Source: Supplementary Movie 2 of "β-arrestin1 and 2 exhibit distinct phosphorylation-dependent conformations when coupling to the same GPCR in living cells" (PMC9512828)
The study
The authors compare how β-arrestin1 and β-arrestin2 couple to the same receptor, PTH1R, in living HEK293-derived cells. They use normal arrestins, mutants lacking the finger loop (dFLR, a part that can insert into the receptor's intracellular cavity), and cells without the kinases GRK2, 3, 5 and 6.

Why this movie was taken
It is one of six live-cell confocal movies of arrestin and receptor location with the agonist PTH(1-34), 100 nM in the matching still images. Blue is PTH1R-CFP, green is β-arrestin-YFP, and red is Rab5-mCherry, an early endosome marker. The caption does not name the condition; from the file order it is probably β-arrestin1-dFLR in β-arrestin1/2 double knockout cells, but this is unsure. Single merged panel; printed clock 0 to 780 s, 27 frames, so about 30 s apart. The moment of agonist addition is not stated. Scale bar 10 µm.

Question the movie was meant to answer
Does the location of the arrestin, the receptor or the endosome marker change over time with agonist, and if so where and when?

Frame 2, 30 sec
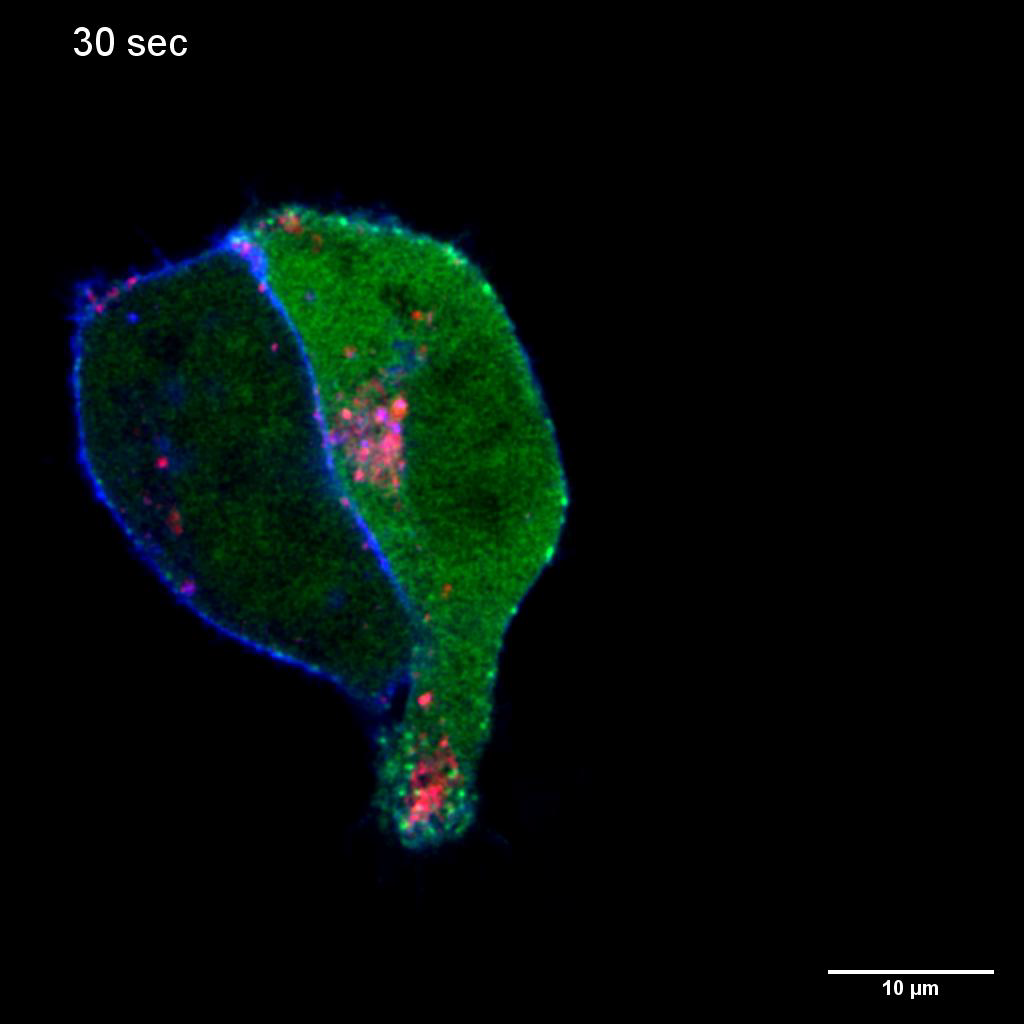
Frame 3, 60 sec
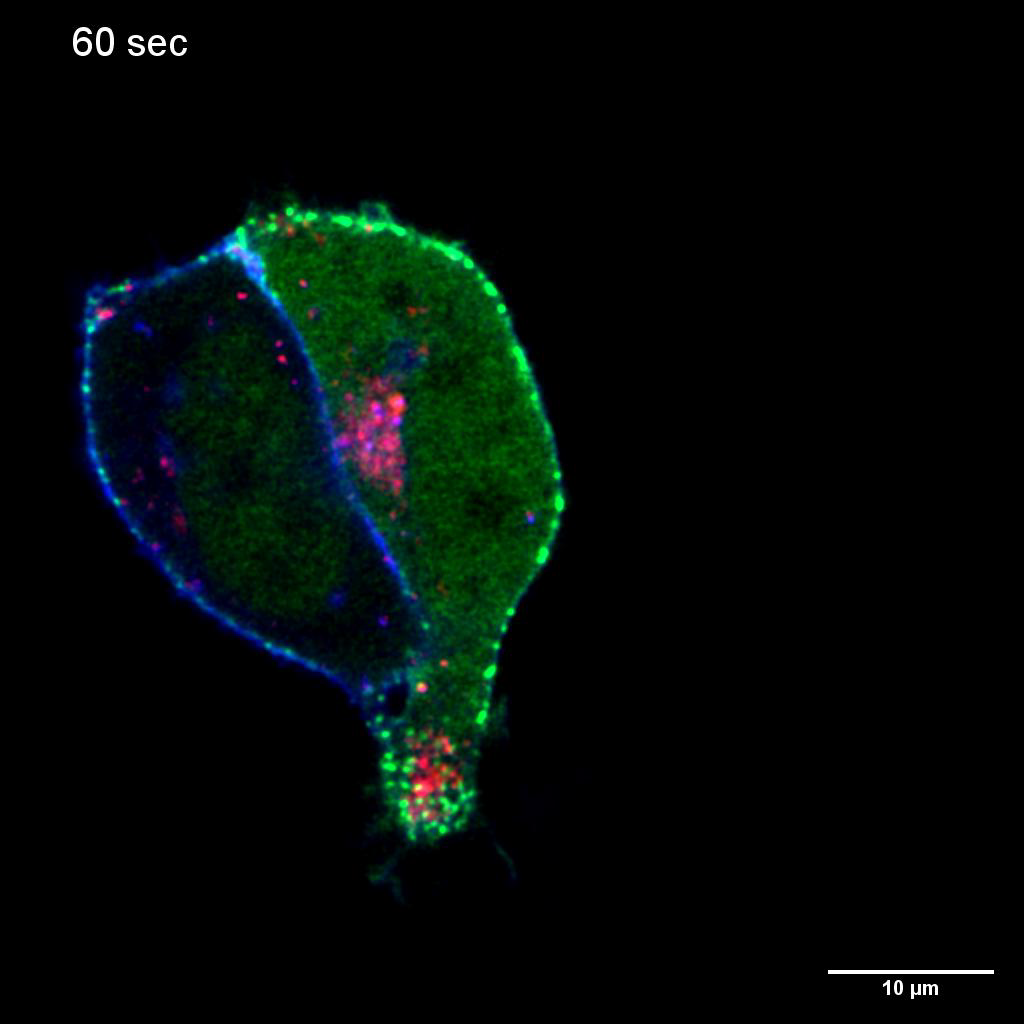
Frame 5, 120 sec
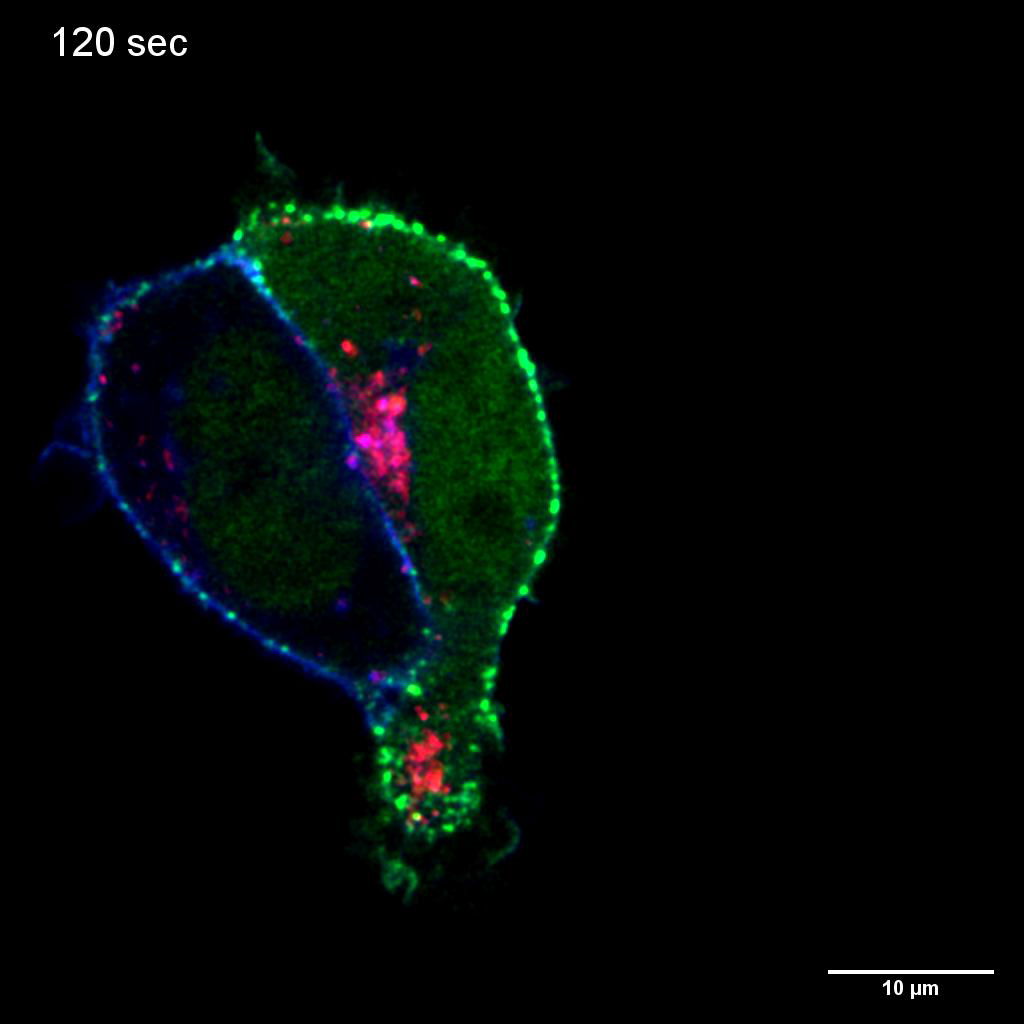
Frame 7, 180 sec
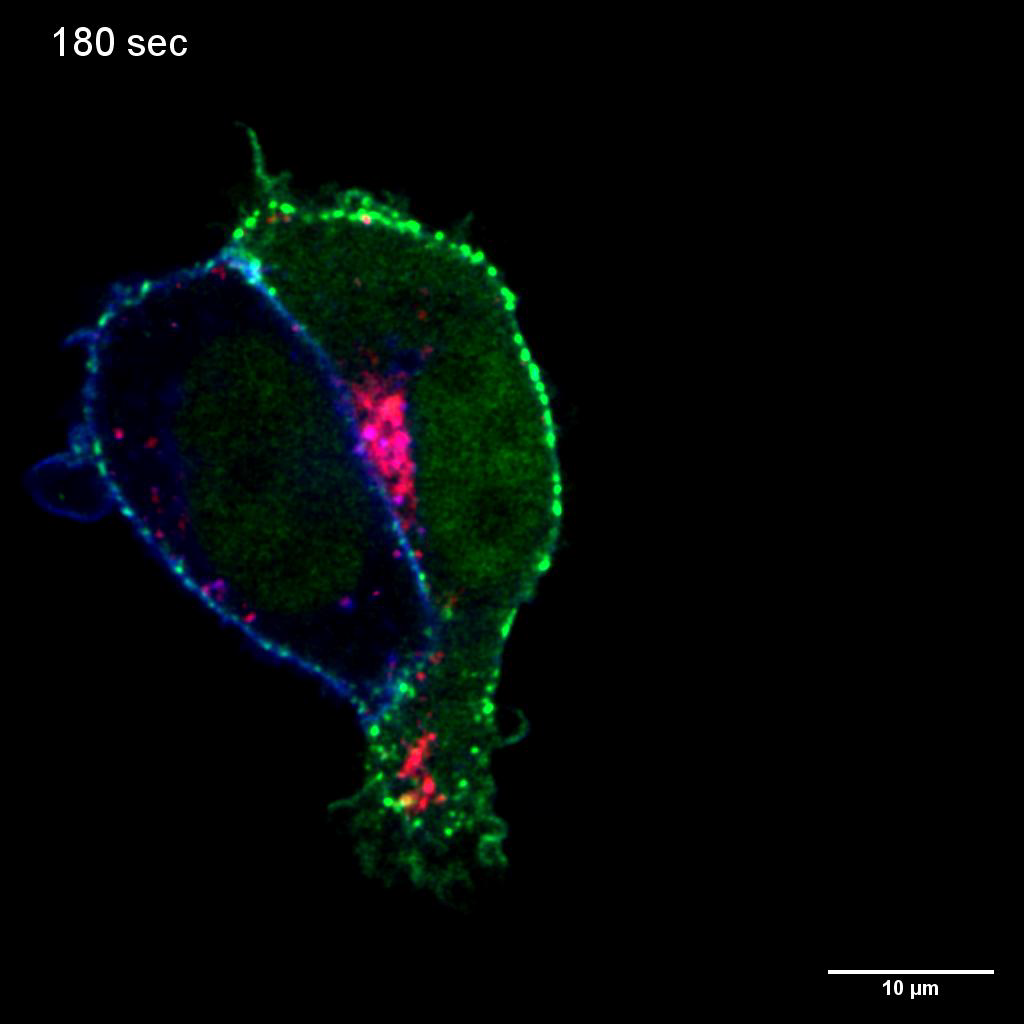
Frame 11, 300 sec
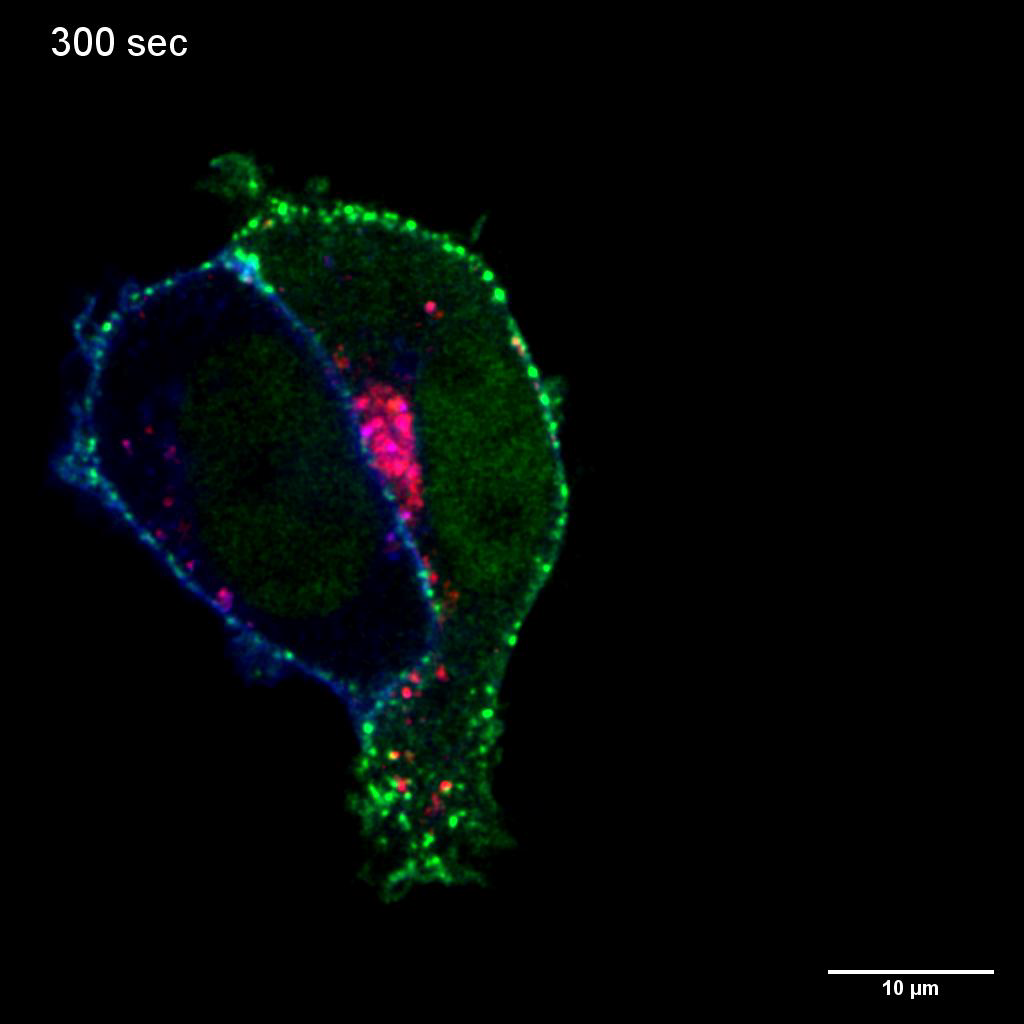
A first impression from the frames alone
Β-arrestin breaks into beads while PTH1R still looks like a continuous membrane line. Frames: along the arrestin-poor cell's free edge arrestin appears as discrete spots from 30-60 s, but receptor-CFP between the spots stays as an almost unbroken line and does not obviously collect into matching beads. Established: activated arrestin can collect in clathrin-coated structures without its receptor for some other GPCRs. Inference: arrestin activated by PTH1R may move to, or stay in, pits with little receptor. If so, the beads are arrestin-loaded pits and not stable receptor-arrestin complexes, and the lack of arrestin on receptor endosomes follows naturally. Alternatives are excess unclustered receptor masking the clustered part, limited resolution, and FRET dimming of CFP exactly where arrestin binds.

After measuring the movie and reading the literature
Receptor does gather weakly at arrestin spots
After hormone the arrestin forms spots along one cell's free edge while the receptor looks like an even line, but measurement shows the receptor is also slightly brighter at those spots, although the boundary between the two cells was too unclear to judge.

Some results go against my reading and come first. At the contact between the two cells, receptor follows arrestin in only 11 of 26 frames after the start, and in 1 of 26 once 9% of arrestin signal is removed as possible leak. The contact holds two membranes and borders bright cytosol, so it cannot decide. The lower-left edge shows nothing at 60 s. A YFP-only control, a FRET correction and a clathrin label would be needed and do not exist here.

After PTH, arrestin leaves the cytosol and forms a row of spots along the cell edge. The first reader noticed that receptor in the arrestin-poor cell still looks like an unbroken line, and proposed spots loaded with arrestin but poor in receptor. The look is real: arrestin contrast rises from 0.31 to 0.53 in two minutes while receptor contrast stays at 0.11-0.13.

On that cell's free edge, however, receptor does gather weakly at the spots. The two profiles match no better than the chance limit before recruitment, then exceed it in 26 of 26 frames, and in 24 of 26 after subtracting 12% leak. At the spots receptor is 5-19% above its surroundings, arrestin about 60-110%. Tracing on receptor alone and leaving out Rab5-bright places change nothing; simulated compression leak is too small.

The neighbour suggests why the eye is misled. It has about half the surface receptor and more arrestin, and its receptor is clearly beaded at 60-120 s, correlation 0.78-0.82. Receptor excess per arrestin excess is similar in the two cells early on, and in 13 frames compared the left cell is equal within error in 9 and higher in 4. After leak subtraction the neighbour's match holds in 14 of 26 frames, mainly the first 330 s, so its late values may be leak. The simplest reading is a bright unclustered background over spots that contain receptor. That is measured in one movie and two cells, on display-scaled, compressed images; the cause of the spots and the receptor-to-arrestin ratio are untested.

In two of two probable wild-type movies receptor joins the spots more strongly. The other dFLR movie is undecided.

The paper's own analysis agrees: receptor with arrestin1-dFLR rises about two-fold and stays, and its Fig. 1d shows the edge beads. The nearest paper opened places most PTH1R-arrestin2 complexes inside clathrin clusters. That these beads are such clusters is inference. Missing arrestin on receptor endosomes is the authors' reduced co-internalisation and does not need receptor-free arrestin. A mixed population is not excluded.

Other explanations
1. Beads hold mainly receptor-free arrestin (first reader). About 12%. For: CFP excess is 5-19% against 60-110% for YFP; contact beads show almost no receptor match after leak subtraction (1 of 26 frames); no match on the lower-left edge at 60 s. Against: 26 of 26 frames on the whole left free edge; receptor per YFP not lower than in the neighbour in 13 of 13 frames within error. The contact holds two membranes and borders bright arrestin cytosol, so it is a poor test either way.
2. YFP or codec leak makes the CFP peaks. About 12%. For: early dB/dG is similar in both cells; the right edge loses its match in 12 of 26 frames after 9% subtraction. Against on the left edge: 24 of 26 frames survive 12%; bulk leak is at most about 7% here and about 1% in Movies 1 and 4; red barely changes. No YFP-only control exists.
3. Membrane folds brighten both channels. About 6% as main cause, likely a contributor; the bottom process was already patchy in CFP at 0 s. Against: left-edge match is at the chance limit at 0 s.
4. Blur or channel delay hides the match: minor; peak lag 0-1 pixel on the left edge, but up to 5 pixels at the contact.

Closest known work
PMC11615292 (opened, passages; nearest): single-molecule TIRF of PTH1R, β-arrestin2 and clathrin; most arrestin-receptor complexes form within clathrin clusters. Same receptor and consistent with receptor in beads; differs in wild-type β-arrestin2 and clathrin label.
PMC9512828 (source, opened): modest lasting receptor-arrestin1-dFLR co-localisation; no along-membrane profile. What is left as new is only that profile in one cell.
PMC9681205 (opened, passages): β-arrestin2 with β2V2R and clathrin; different receptor.
PMC5103873 (opened, passages): PTH1R with arrestin3, translocation by 10 min and shared vesicles at 40 min; no bead analysis.
PMC4767649 and PMC6058965 (Eichel 2016, 2018, receptor-free arrestin in coated structures): seen only as citations; PMC6058965 could not be opened.

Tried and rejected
Codec leak and YFP leak as sole source of left-edge CFP peaks: too small; not rejected for the right edge after about 360 s. Tracing bias: blue-only trace agrees. Channel delay on the left edge: 0-1 pixel. Flat-membrane puncta in the bottom process: correlation 0.51-0.68 from 30 s, but CFP was patchy at 0 s, so weak evidence. Cell contact: inconclusive, not used as support. Movies 3 and 6: detection picks noise and existing structure, dropped as negative controls.

